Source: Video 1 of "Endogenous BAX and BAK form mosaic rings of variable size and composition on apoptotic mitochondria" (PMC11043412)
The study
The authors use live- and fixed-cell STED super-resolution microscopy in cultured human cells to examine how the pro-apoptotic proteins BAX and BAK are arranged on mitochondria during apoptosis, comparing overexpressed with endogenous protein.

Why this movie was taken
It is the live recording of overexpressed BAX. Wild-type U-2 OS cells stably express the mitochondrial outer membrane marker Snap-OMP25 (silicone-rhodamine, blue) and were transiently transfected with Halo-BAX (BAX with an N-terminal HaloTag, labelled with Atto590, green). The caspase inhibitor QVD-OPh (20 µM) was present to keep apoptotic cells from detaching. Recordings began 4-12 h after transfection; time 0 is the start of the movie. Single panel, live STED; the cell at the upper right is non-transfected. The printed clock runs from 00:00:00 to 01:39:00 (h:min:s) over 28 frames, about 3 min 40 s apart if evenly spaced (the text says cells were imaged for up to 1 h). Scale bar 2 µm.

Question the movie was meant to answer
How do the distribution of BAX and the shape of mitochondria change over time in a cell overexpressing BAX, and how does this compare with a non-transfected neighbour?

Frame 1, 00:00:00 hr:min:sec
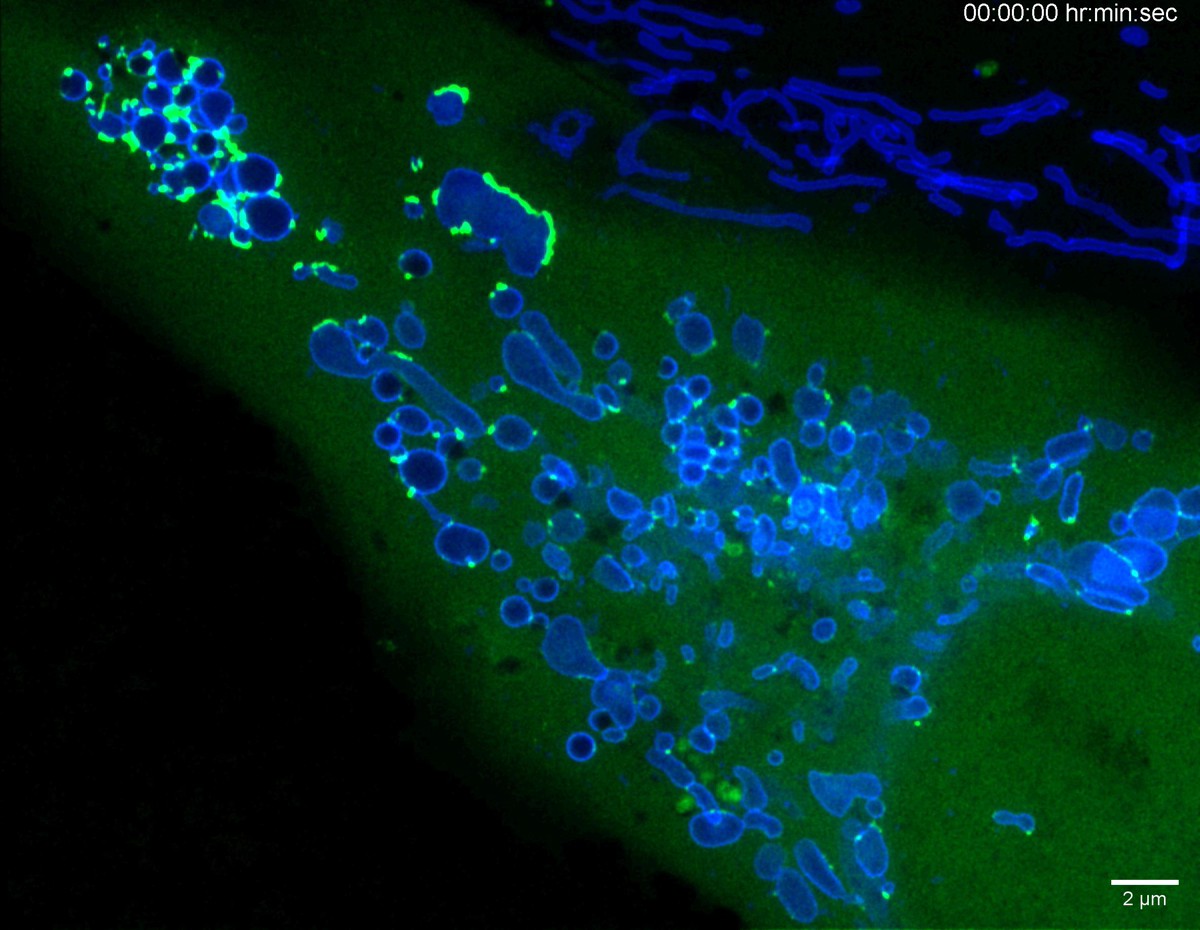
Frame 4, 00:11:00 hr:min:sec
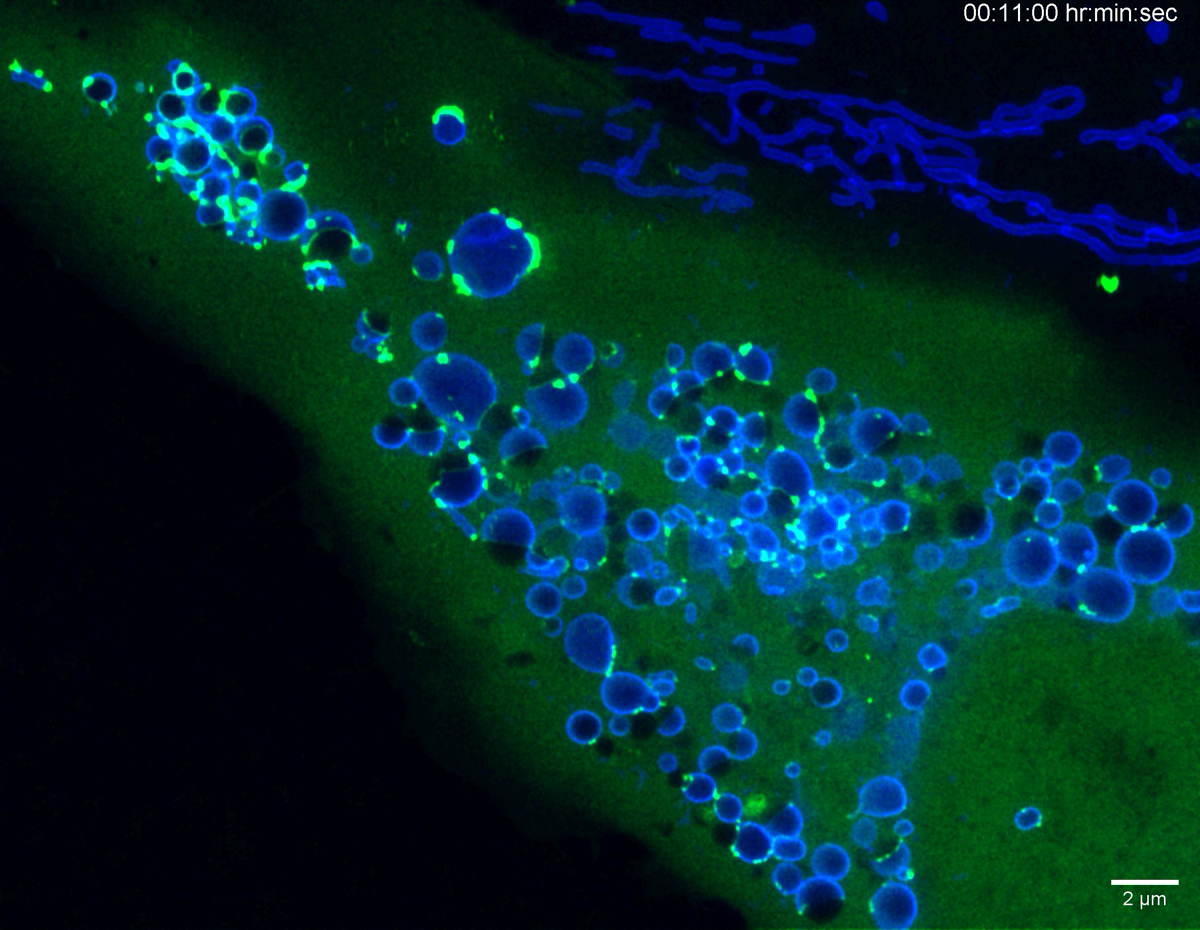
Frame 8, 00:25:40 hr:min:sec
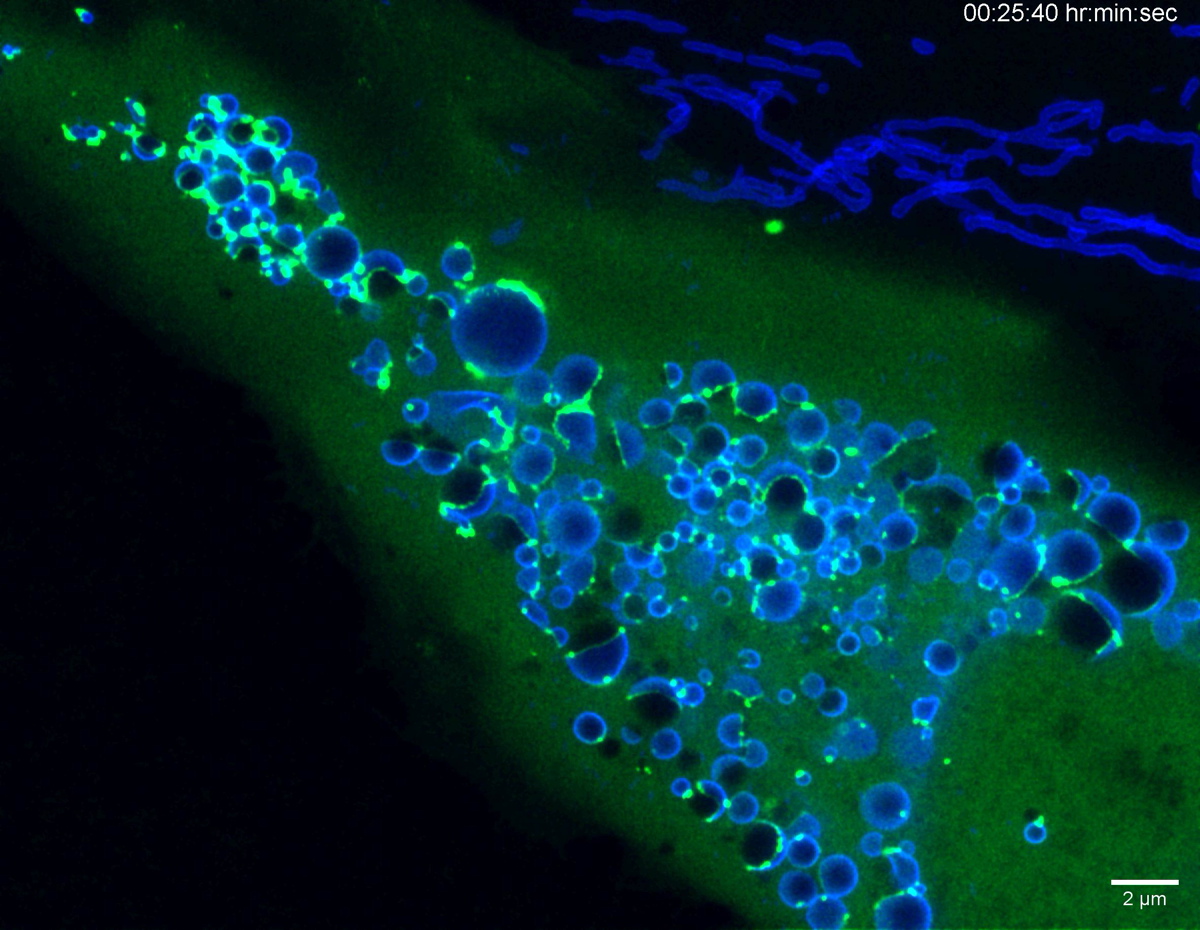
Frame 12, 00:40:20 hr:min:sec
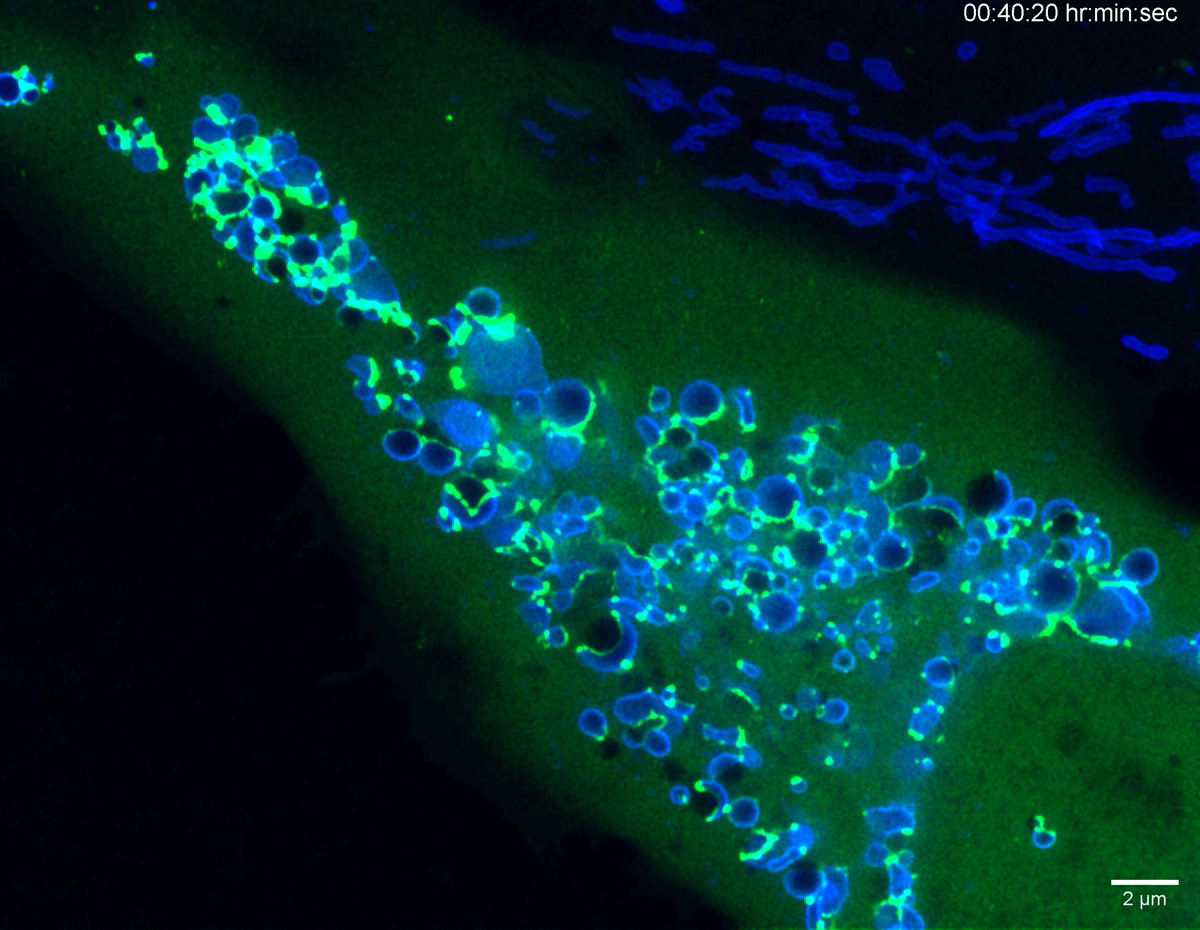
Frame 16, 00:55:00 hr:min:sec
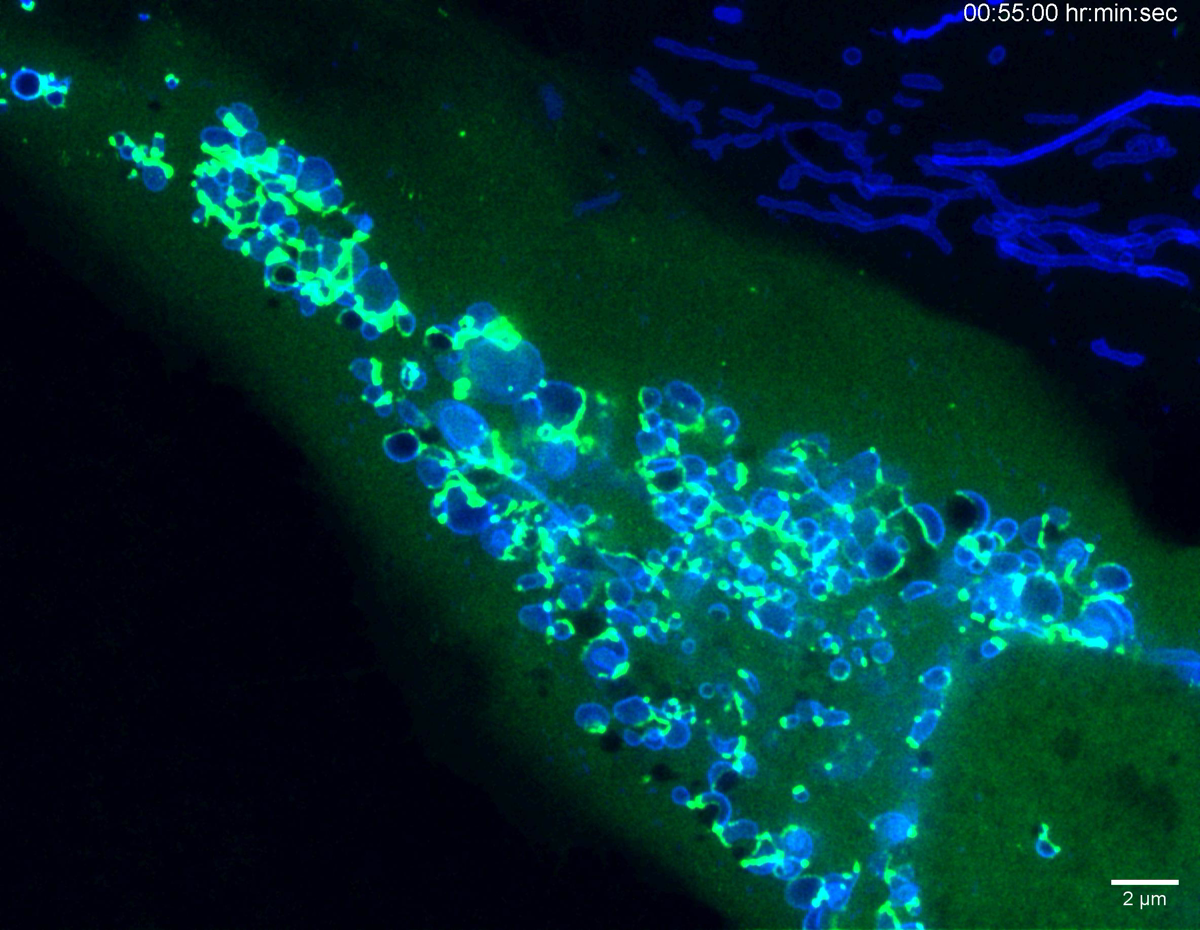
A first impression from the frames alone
Late-entering mitochondria look brighter in OMP25, suggesting a built-in test of light exposure. Seen: the tip mitochondria that come into view from about frame 20, and the body beside the nucleus at the field edge, show strong OMP25 and little BAX compared with the long-imaged cluster. In the neighbour, a much brighter tubule enters around frames 13-14 and stays tubular while its dim neighbours gain rings. Established: organelles outside the scanned area are bleached less. Inference: these organelles have received less light. The tip ones are already fragmented and carry some BAX, so direct scanning may not be needed for that. Their lower BAX load leaves open that STED light speeds assembly or that distal mitochondria lag. The bright neighbour tubule also suggests little outer-membrane mixing with bleached tubules. Height in the cell or different OMP25 loading could give the same pattern.

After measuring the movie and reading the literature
Newcomers look brighter, probably because they bleached less
In the one movie that can be tested, mitochondria that drift into view late look brighter in the membrane dye, most likely because they were scanned fewer times, while their BAX coverage is lower than in the densest BAX cluster but overlaps that of the other mitochondria scanned throughout.

What would settle this cannot be run: raw intensities, a z-stack and a view of the unscanned surroundings are missing, and no other movie of the paper can test it (0 of 3). Everything here rests on one movie and two cells.

Mitochondria that arrive late are brighter in the outer-membrane marker. In the non-transfected neighbour, those near the inflow edges begin no brighter than the interior (AUC 0.46 in frame 1) and later exceed it, up to 0.80. From frame 16 they beat a static control strip in 13 of 13 frames; in frames 10-15, in only 4 of 6. One tubule slides in at about frames 9-13, nearly twice as bright as residents on the display. At the tip of the dying cell, 3 of 3 objects follow order of arrival: 223, 136, 95. Bleaching by repeated scanning is the simplest cause; the nearest paper I opened already describes rapid bleaching of SNAP-SiR in STED. Three results fit less well: a bright edge tail in frame 1, little dimming inside the dying cell, and a gradient along the tubule that changes sign.

The size of the effect cannot be read. Blue percentiles stay close to frame 1 while the black level climbs from 0 to 39, as simulated bleaching followed by histogram matching does. A published ImageJ tool works this way; the Methods I read do not name it. Order within a frame survives, ratios do not.

The claim of little BAX holds only against the dense cluster. All 4 late groups are below it at 9 of 9 threshold pairs, but that cluster was already ahead in frame 1, 0.23 against 0.03. Against the other four resident regions, 35 of 36 late values lie within range. Not everything agrees: the small trio is slightly below the isolated resident fragment at 9 of 9 pairs, the nuclear body at 6 of 9, newcomers have fewer saturated BAX pixels, and one bright late object of uncertain cell has no BAX. The single ring that could be followed, frames 10-24, shows no steady gain.

So the accidental exposure comparison neither supports light-driven BAX assembly nor excludes it: green saturates, Atto590 may bleach, and the cell is already dying. Rings in the neighbour are dim (7 of 8 hits in frame 28), but detection is unreliable and dose is confounded with time in view. Membrane mixing is untested. Fig. 1A shows the bright newcomers without comment in its legend; Fig. S1 was judged from text only.

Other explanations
1. Height or focus. For: tip and nuclear body may be thick or compacted; no z-stack exists to test it. Against: a thin in-focus tubule enters bright and the neighbour's edge excess grows with time. About 8% as main cause; may contribute to tip and body.
2. Unequal OMP25 loading. For: cannot be excluded for any one object; frame 1 edge tail. Against: no median edge excess in frames 1-9; 3 of 3 tip objects in entry order. About 4%.
3. Fixed field shading. Against: frame 1 AUC 0.46; bottom strip without late rise. About 1%.
4. Frame correction creates the contrast. It distorts ratios, but one monotonic map per frame cannot reverse order within a frame (inference). Contributor only.
5. STED light speeds BAX assembly. For: 4 of 4 late groups below the dense cluster, trio below the isolated fragment at 9 of 9 threshold pairs, less saturated BAX. Against: 35 of 36 values within the range of other residents; cluster ahead at frame 1; 1 of 1 tracked ring shows no steady gain. Possible lower Atto590 bleaching in newcomers would hide a deficit. About 15% for a sizeable effect.
6. Distal mitochondria lag. For: farthest tip has less BAX than the cluster. Against: the distal cluster leads the cell in frame 1. About 7%.

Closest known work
Nearest: PMC9907107 (opened in part). It says SNAP-SiR in mitochondrial STED causes low photodamage but rapid photobleaching, about 7 practical frames for COX8A-SNAP-SiR, and shows swelling with another dye. Same: SNAP-SiR bleaching in live STED. Differs: inner membrane, no newcomer-versus-resident comparison, no BAX.
PMC7871415 (opened in part): the ImageJ correction that matches each frame's histogram to the first. Same: the signature seen here. Differs: a method paper, not this movie.
Abstracts only: PMC4589784 (STED bleaching and scan speed); PMC8901441, PMC4755111, PMC5589231 (BAX/BAK assembly, rings, recruitment). A search for light-induced BAX recruitment gave no direct match.
Left as new: only the accidental newcomer-versus-resident comparison in this one movie; the cause is ordinary bleaching.

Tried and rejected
Fixed-cut-off masks for BAX: they suggest a deficit, but halos of bright objects enlarge the mask; replaced by local-maximum masks with nine threshold pairs. Bleaching rate from blue values: rejected, display matched to frame 1. Ring counts: 4 hits in frame 1, 9 in frame 20, 8 in frame 28, with false hits, so unreliable. Tubule gradient as a dose record or mixing test: sign changes between frames 13 and 17, near saturation; no fusion with a dim tubule was established, so outer-membrane mixing is untested. Video 2 as control: saturated, so its flat edge AUC (0.39-0.49) is no valid null.

